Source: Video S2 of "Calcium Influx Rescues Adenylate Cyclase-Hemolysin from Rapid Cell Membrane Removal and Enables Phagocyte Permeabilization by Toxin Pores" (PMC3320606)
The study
The authors add fluorescently labelled, enzymatically inactive versions of CyaA (toxoids) to cultured mouse phagocytes and follow where the protein goes. They compare an intact toxoid (dCyaA) with mutants. CyaA binds the surface receptor CD11b/CD18.

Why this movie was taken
It shows the double mutant dCyaA-KP (printed label: CyaA-MalE-OVA-E570K+E581P-AC−), described from earlier work as binding the receptor but not conducting calcium into cells or forming pores. A companion movie shows dCyaA. Cells are live J774A.1 mouse macrophages in glass-bottom dishes at 37°C, with 5 µg/ml toxoid. Green is Alexa Fluor 488 attached to the toxoid; no membrane, nucleus or organelle marker is shown. Single panel, 512 × 512 pixels, fluorescence microscope, 60×/1.35 oil objective. The printed clock runs from 3.6 to 20.0 min of incubation over 20 frames (roughly 50 s apart if evenly spaced); playback is 2 frames per second. No scale bar is visible in the frames supplied.

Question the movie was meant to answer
Where is the labelled toxoid on or in the cells, and does its distribution change during the incubation, and if so when?

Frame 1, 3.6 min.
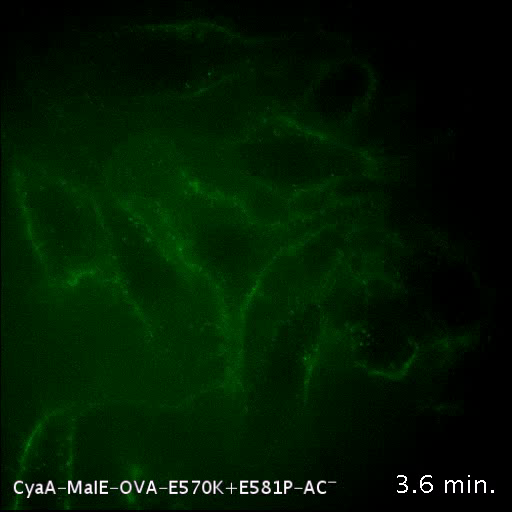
J774A.1 macrophages carry the integrin CD11b/CD18 (complement receptor 3) on their surface, and CyaA uses it as its docking site. In other work, intact toxin then inserts its hydrophobic segments into the plasma membrane, lets calcium into the cell, delivers its adenylate cyclase domain across the membrane, and in a separate activity forms small pores that leak potassium. Receptor and bound ligand can also be taken up by endocytosis. This toxoid has no cyclase activity, so cAMP should not rise, and its E570K+E581P substitutions remove calcium entry and pore formation while sparing receptor binding. The experiment therefore asks where receptor-bound toxoid goes when those membrane activities are missing.

By 3.6 min the toxoid has already reached the cells and decorates their surfaces: it traces thin, slightly granular outlines of the macrophages, while most cell interiors stay dark. Stronger stretches lie where neighbouring cells meet, probably because two membranes, or folds of one, overlap there. The haze between cells is probably unbound toxoid in the medium plus out-of-focus surface signal. A few small puncta sit just inside or over some cell margins, notably in one cell at the right; without a membrane marker, they could be early endosomes or clusters on surface ruffles.

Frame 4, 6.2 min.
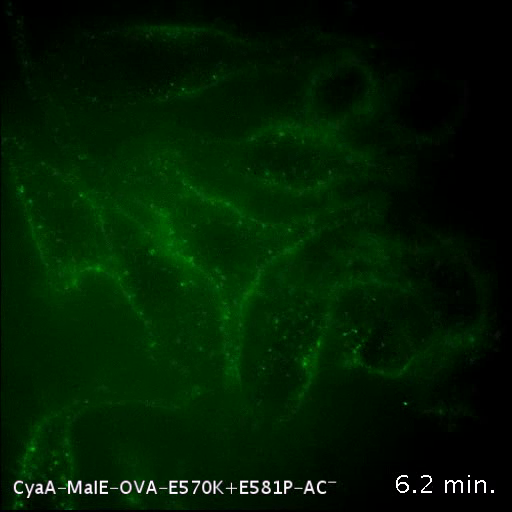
The macrophages are probably starting to internalise receptor-bound toxoid. Dots of toxoid are building up inside the cell outlines, while the outlines stay labelled and become more beaded. The change is gradual and uneven between cells. The cell next to the early punctate one gains scattered dots by 4.5 min and has many by 6.2 min, the cell at the lower left fills with dots from about 5.4 min, and the spindle-shaped cell in the upper part of the group has only a few, close to its margin.

Small carriers pinching off the plasma membrane and feeding early endosomes would fit this minutes-long timescale, and toxoid still binding from the medium could keep the surface labelled. This strengthens the endosome reading of the first puncta, although clusters on the upper or lower membrane, or a focus shift, could contribute. If it is uptake, it needs neither toxin-driven calcium entry nor pores, which this mutant lacks.

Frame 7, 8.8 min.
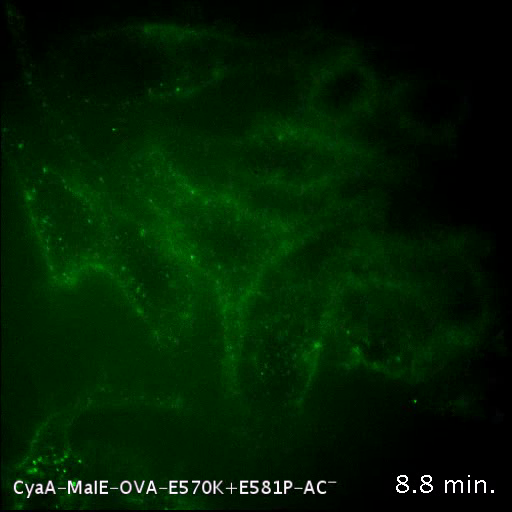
Internalisation of the toxoid appears to be continuing, and it now involves more of the macrophages. The cell at the left edge of the group, mostly outlined at 6.2 min, gains dots within its outline from about 7.1 min and holds many small ones by 8.8 min. In the lower-left cell the dots become brighter and gather into a compact cluster by 8.8 min. Small endocytic carriers fusing with one another and with early endosomes would concentrate toxoid this way, though no individual fusion can be followed at this frame spacing.

The toxoid is not cleared from the surface, since the cell borders remain labelled, but they look softer and less sharply beaded. Dots also fade in the spindle-shaped cell and in the two early punctate cells. Because borders and dots blur together there, focus drift is a likelier cause than loss or recycling of toxoid, so brightness cannot yet be read as a shift from membrane to endosomes.

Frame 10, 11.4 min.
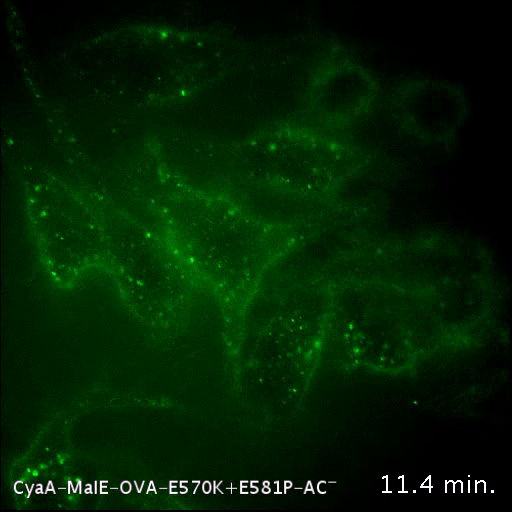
Toxoid is now in dots throughout most of the macrophages, as expected if receptor-bound protein keeps entering and collecting in endosomes. Little changes until 9.7 min. By 10.5 min fine dots appear across the broad central cell, which had held few, and by 11.4 min they are brighter there and in its neighbours. The spindle-shaped cell and the two early punctate cells show their dots again, which supports focus drift rather than toxoid loss as the reason for their earlier fading. Part of the present gain may likewise be refocusing.

In the lower-left cell, the dots that can be seen clear of the printed label become fewer and about one and a half times as bright, with little change in width. Endosomes fusing or clustering would do this, but part of the cell lies behind the label and some dots may simply have moved there. Borders remain labelled, so a surface pool persists alongside the dots, either not yet internalised or replenished from the medium. The two rounded cells at the edge of the group still show mainly outlines, so they may take up toxoid more slowly or lie at a different height.

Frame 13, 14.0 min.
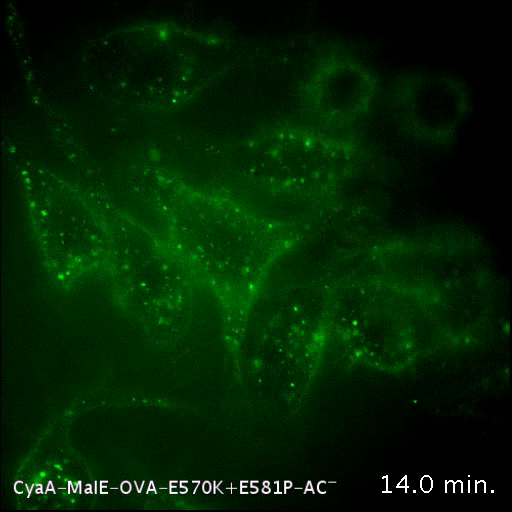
The macrophages seem to be moving still more receptor-bound toxoid into endosomes, and the dots now stand out more than the surface label in many of them. They blur across the group at 12.3 min, when focus probably slips, then return by 13.1 min. By 14.0 min the spindle-shaped cell and the left-edge cell hold more distinct dots than at 11.4 min, and the broad central cell holds more fine dots, each about as bright as before. The large cell at the upper left adds to the dots along one side of its dark interior, probably around the nucleus. Because the gain outlasts the blur, continued uptake fits better than refocusing alone.

In the two early punctate cells, some dots are larger and brighter, consistent with endosomes fusing or clustering. Toxoid at the borders of the broad central cell brightens by about a fifth and holds roughly level elsewhere. The surface pool is therefore not visibly draining, and fresh binding from the medium is probably replacing what enters. The two rounded cells brighten too, but still show mainly diffuse outlines, so uptake there remains unresolved.

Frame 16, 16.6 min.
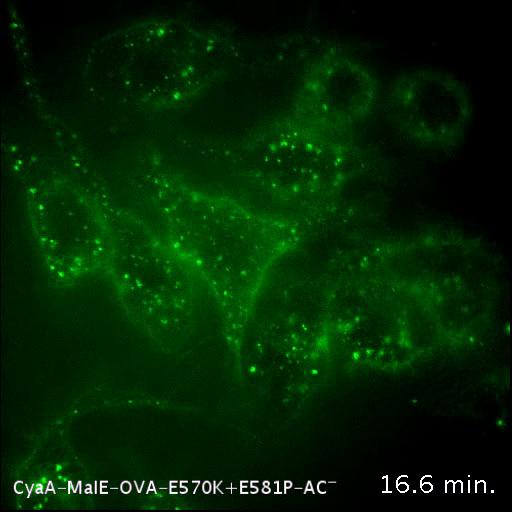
The macrophages are still accumulating toxoid in endosome-like dots, which become brighter and more numerous: the number of bright dots across the group nearly doubles between 14.0 and 16.6 min. Most dots keep about the same width, so each seems to gain toxoid more than it swells; clear enlargement is limited to a few dots, mainly in one early punctate cell. In the spindle-shaped cell, scattered dots resolve by 15.7 to 16.6 min into a ring around a dark interior, probably the nucleus. The left-edge cell shows a similar arrangement by 16.6 min, and one early punctate cell lines up large dots beside its dark centre from 14.8 min. Clusters scattered over the upper or lower membrane would not be expected to encircle the nucleus, which strengthens the uptake reading, although their depth is not measured here. In other cells, dynein carries maturing endosomes inward along microtubules as they fuse, which may be happening here.

The two rounded cells, unresolved until now, gain a few dots from about 15.7 min, as do the large cells at the right. Nuclear outlines sharpen at the same time, so a higher focal plane probably adds to the gain. The broad central cell also gains dots, fainter than its neighbours' but not clearly smaller, and its borders remain labelled, so a surface pool persists.

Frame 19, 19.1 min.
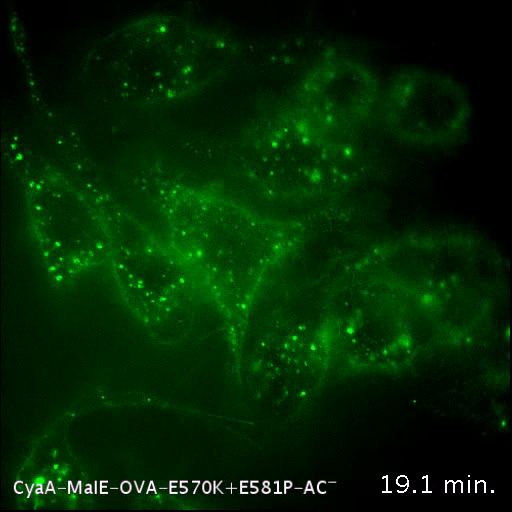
The macrophages now mostly seem to rearrange toxoid they have already taken in, with little sign of a new wave of uptake: the number of dots across the group is the same at 19.1 as at 16.6 min. In the spindle-shaped cell, a few dots around the dark interior become broader and brighter while many small ones remain. The ring looks thinner at 18.3 min but most of its dots are visible again by 19.1 min. Between the left-edge and broad central cells, another macrophage's scattered dots become an arc beside a dark area, probably its nucleus. Both changes fit endosomes moving inward and some of them fusing or clustering, though neighbouring dots cannot be tracked individually.

Focus remains a rival explanation for the size change. The rounded cells blur while a thin process of the lower-left cell sharpens, as a plane nearer the glass would produce, so the rounded cells' earlier gain in dots remains uncertain. That process and the central cell's borders still carry toxoid, so a surface pool coexists with the endosome-like dots at 19 min. The central cell's dots stay fainter than those around it, so the cells still differ in how much toxoid each dot has collected.

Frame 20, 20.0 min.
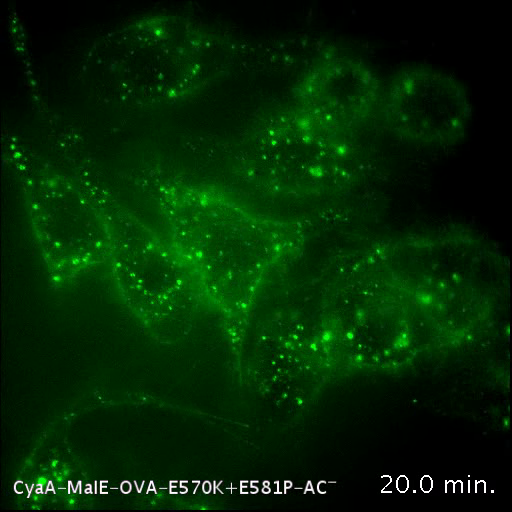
The macrophages show no new phase in the last interval. More dots are visible and most look brighter than 50 s earlier, across nearly all cells at once and with hardly more total toxoid signal, so a sharper focus explains most of this gain. In the cell between the left-edge and broad central cells, the dots now trace a fuller curve around the dark interior, and the large upper-left cell has a clearer arc beside its own. Both fit endosomes gathering near the nucleus, now seen more sharply. The spindle-shaped cell has a few large compound dots among many small ones.

Dots reappear in the outermost rounded cell, so its earlier gain was probably real, with focus deciding when they show. Refocusing could also explain the bright dot that replaces a diffuse patch beside the early punctate cells.

Over 16 min, the toxoid went from mainly surface outlines to many dots within the cells, gradually and at different times in different cells. Borders ended brighter than they began, so the cells kept binding toxoid while the dots accumulated, and the dots did not form by emptying the surface. If the dots are endosomes, receptor binding without calcium entry or pore formation is sufficient for uptake; their identity needs markers.

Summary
J774A.1 macrophages bind the toxoid, presumably through CD11b/CD18, and appear to take it up into endosomes. At 3.6 min toxoid mainly outlines the cells, with a few puncta. Dots build up inside the outlines from about 4.5 to 6.2 min, first in the cells at the right and then at the lower left. The left-edge cell follows by 8.8 min, and the broad central, spindle-shaped and large upper-left cells show clear dots by 10.5 to 11.4 min. The large cells at the right and the two rounded cells show them only from about 15 min.

Dots become brighter and more numerous until about 17 min and gather around dark interiors, probably nuclei, forming rings by 16.6 min and arcs by 20.0 min. Most keep about the same width; a few large compound dots appear in the spindle-shaped and early punctate cells. In other cells, inward transport and fusion of maturing endosomes would produce this pattern. Borders stay labelled and end about 1.3 to 1.9 times brighter than they began, while the haze in the medium does not rise, so toxoid keeps binding as the dots accumulate. Focus drift, notably at 8.8 to 9.7, 12.3 and 18.3 to 20.0 min, changes apparent dot number and brightness but does not explain the lasting accumulation.

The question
The toxoid is first mainly on the cell surface and is then increasingly found in dots inside the cell outlines, with a persistent, growing border pool at 20.0 min. The movie answers where and when only partly. The overall change is clear from 3.6, 8.8, 14.0 and 16.6 min. It starts by about 4.5 to 6.2 min in the earliest cells, is widespread by 11.4 to 14.0 min, and has no single switch time. Rings around probable nuclei at 16.6 min are the best evidence that the dots are internal. Dots along the margin are weaker evidence: in the companion movie of another toxoid, CyaA-ΔAC, in energy-depleted cells, dots still form along the cell rims, whereas in untreated cells they spread through the interior, as here. Endosome identity and the internalised fraction remain unresolved without markers or a stable focus.

In the dCyaA companion, toxoid stays mainly in continuous outlines, with a few small beads appearing by 14 to 20 min. The mutant also stays mostly at beaded borders when ionomycin lets calcium in, or when dCyaA is present. The mutant alone therefore forms interior dots sooner, which fits calcium entry holding toxoid at the surface, although dyes, cell shape and focal plane differ between the movies. In earlier work this mutant bound J774A.1 cells normally but raised no calcium and did not enter membrane patches [PMC2869314]. Another group reports that calcium influx is needed for endocytosis of active toxin [PMC3772820], so the role of calcium may depend on the toxin form or entry route.

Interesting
First, neighbouring macrophages accumulate dots at different times. They may differ in CD11b/CD18 level or endocytic activity. I am moderately sure the difference is real, since cell height and focus contribute. Staining CD11b and measuring uptake in z-stacks of the same cells would test it.

Second, a few dots in the spindle-shaped and early punctate cells become large and compound while most dots stay small, and the central cell's dots stay fainter than its neighbours'. Endosomes may fuse, or simply load with toxoid, at different rates. I am moderately sure of the pattern and unsure of the cause, because focus changes apparent size and brightness. Rab5, Rab7 and LAMP1 markers, faster imaging and nocodazole would separate fusion, clustering and microtubule transport.

Third, thin processes, at the upper left and from the lower-left cell, carry beaded toxoid, clearly so from about 10 min. The beads could be receptor clusters or endosomes in transit. My confidence in either is low. An acid wash or a surface quencher such as anti-Alexa 488 antibody would distinguish them.

